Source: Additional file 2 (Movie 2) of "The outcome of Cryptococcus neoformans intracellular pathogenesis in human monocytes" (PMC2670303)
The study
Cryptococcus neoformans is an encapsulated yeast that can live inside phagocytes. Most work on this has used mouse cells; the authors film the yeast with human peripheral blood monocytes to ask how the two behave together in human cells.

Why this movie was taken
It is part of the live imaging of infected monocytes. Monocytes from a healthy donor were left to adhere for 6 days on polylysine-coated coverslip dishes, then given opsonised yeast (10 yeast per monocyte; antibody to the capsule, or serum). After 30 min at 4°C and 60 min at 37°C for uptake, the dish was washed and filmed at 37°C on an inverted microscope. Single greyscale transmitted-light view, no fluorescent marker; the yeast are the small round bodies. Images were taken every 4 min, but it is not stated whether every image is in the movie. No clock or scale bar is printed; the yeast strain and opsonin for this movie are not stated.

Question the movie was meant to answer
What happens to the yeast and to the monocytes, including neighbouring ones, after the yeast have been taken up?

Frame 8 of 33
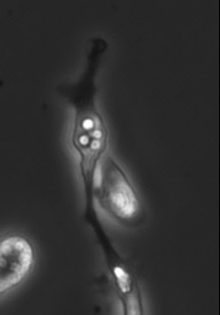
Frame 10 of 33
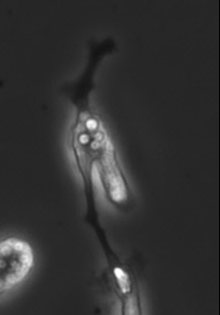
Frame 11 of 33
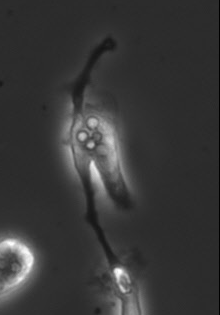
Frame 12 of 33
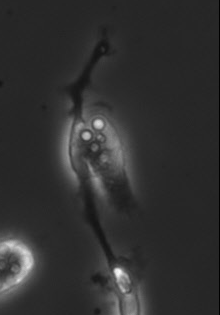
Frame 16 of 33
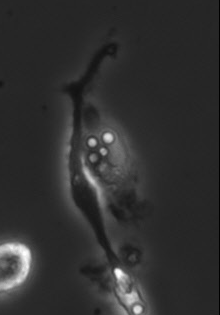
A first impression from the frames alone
All four yeast change hands between two living monocytes, and the donor later leaves without them. Seen: four yeast lie inside the donor's bulge at frame 8. The neighbour covers that bulge at 10-12, the bulge collapses to a strand at 13-16, and all four yeast stay in the neighbour when the donor pulls clear by frame 30-31. Both cells keep ruffling and intact outlines. Established: cell-to-cell spread of Cryptococcus is known but is an uncommon outcome. Inference: this is a complete, non-lytic, multi-yeast transfer. Overlap hides whether it went by local fusion, by expulsion with re-uptake, or by the recipient taking a piece of donor cytoplasm.

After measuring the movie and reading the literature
Four yeast pass together between living immune cells
In one filmed pair of human monocytes, four yeast inside one cell end up within the outline of a neighbour that drapes over it, and the first cell later pulls back without them, which is the event the source paper chose this movie to show.

The tests that would settle the route, namely membrane and cytosol labels, a marker for exposure to medium, and 3D, cannot be run on this single phase-contrast view. What follows is one event in one movie.

The first reader is right about what is visible. Four yeast sit in the bulge of a long, stretched monocyte. A rounded neighbour touches it at frames 5-6 and by frames 10-12 has flowed over the bulge. The donor's outline then slips to the left of the yeast and thins to a strand. All four yeast stay within the neighbour, and the donor pulls clear by frame 30. Drift, repeated frames and the brightness jump at frame 11 do not explain this.

One measurement adds a little. The distances among the four yeast are almost the same in frames 1 and 33, and one rigid turn overlays the two groups to about half a pixel. A search without seeds found the same four bodies in 29 of 33 frames. It failed in frames 9-11, the crossing itself, and in frame 30, so the arrangement is known before and after but not during. A joint move fits fusion or the taking of a piece of donor, but yeast held together by antibody or buds could also leave and be taken up as a clump. Frames are 4 min apart. The reader was right that the movie cannot choose.

Two cautions go against the fuller claim. The donor ends retracted and rounding, so its lasting health is unknown. A pale round body lies in the recipient before contact, so it is not certain that this cell held no yeast.

As a finding it is not new. The paper presents this movie as its example of cell-to-cell spread, one of 2 such events in 27 infected cells, and Figure 3 is made from its first 24 frames. Its statement that the cells fused goes beyond what phase contrast shows. Frames 25-33, where the donor withdraws, are outside the figure but in the published movie. Ma and colleagues had already described the process in human macrophages, with the donor moving away afterwards, and Alvarez and Casadevall in mouse cells. Later work proposes exit followed by uptake, and several spores passing with phagosome transfer is known for other fungi.

The only other movie shows extrusion, not transfer, so there is no replicate. What is left as new is the kept arrangement of four yeast, seen once and with its cause untested.

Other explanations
Routes, none tested; the percentages are judgement.
1. Brief local fusion, as the paper states (about 35%): for, no boundary visible in frames 10-12; against, overlap in phase contrast looks the same and the cells separate again.
2. Recipient takes a donor fragment or the yeast-bearing phagosome (about 35%): for, the bulge is lost and the group arrives in its old arrangement; Figure 2 shows several yeast in one ring of shed polysaccharide, so a shared compartment is plausible; against, no membrane label.
3. Expulsion into a tight cleft and re-uptake, as in Dragotcytosis (about 22%): for, later work favours it; against, no free yeast seen, though 4 min sampling and the unresolved frames 9-11 leave it open.
4. Yeast stay in donor material on or below the recipient (about 6%): against, the strand leaves and yeast move with the recipient.
5. Strand and recipient confused (about 2%): against, the branch, upper process and lower anchor persist to frames 25-26.
Also against 'uninfected recipient': a pale round body of radius about 5-6 px is in it before contact (frames 6-7), and one like it in frames 28-33, with lower contrast than most yeast. Nucleus, vacuole or out-of-focus yeast: undecided.

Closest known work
Nearest besides the source: PMC1976318 (opened, text passages): lateral transfer in human primary macrophages, 4 of 177 infected cells, about 7 min, then 'the donor macrophage moves away'. Same: live human cells, direct transfer, donor departure. Differs: strain JEC21, one yeast in the described example.
PMC2670303 (opened): the source; same event.
PMC1988836 (opened, text passages): mouse macrophages, about 2% of infected cells, approach, fusion, transfer. Differs: mouse cells, one yeast described.
PMC9302974 (opened, text passages): Dragotcytosis, explained as sequential exit and phagocytosis. Differs: mechanism offered, mouse cells.
PMC6746390 (opened, text passages): neutrophil-to-macrophage shuttling with phagosome transfer; 2-3 spores together or in quick succession. Differs: donor cell type, other fungi.
PMC4786427 (search result only, not opened): bacteria spreading by trogocytosis.
Left as new: only the measured keeping of a four-yeast arrangement, in one event.

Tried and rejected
Automatic tracking lost the third yeast after frame 10 and was replaced by hand-read seeds; the seed-free search then checked those, agreeing in 29 of 33 frames. A darkest-column proxy for the donor strand mostly returned background and was dropped. The random-group comparison (0.5% fit within 1 px) used an arbitrary null and is only a guide. The pale body in the recipient was measured but not identified. Drift and repeated frames rejected. Release of yeast at lower right, frames 19-22, belongs to another cell. A search for Aspergillus lateral transfer gave nothing closer.

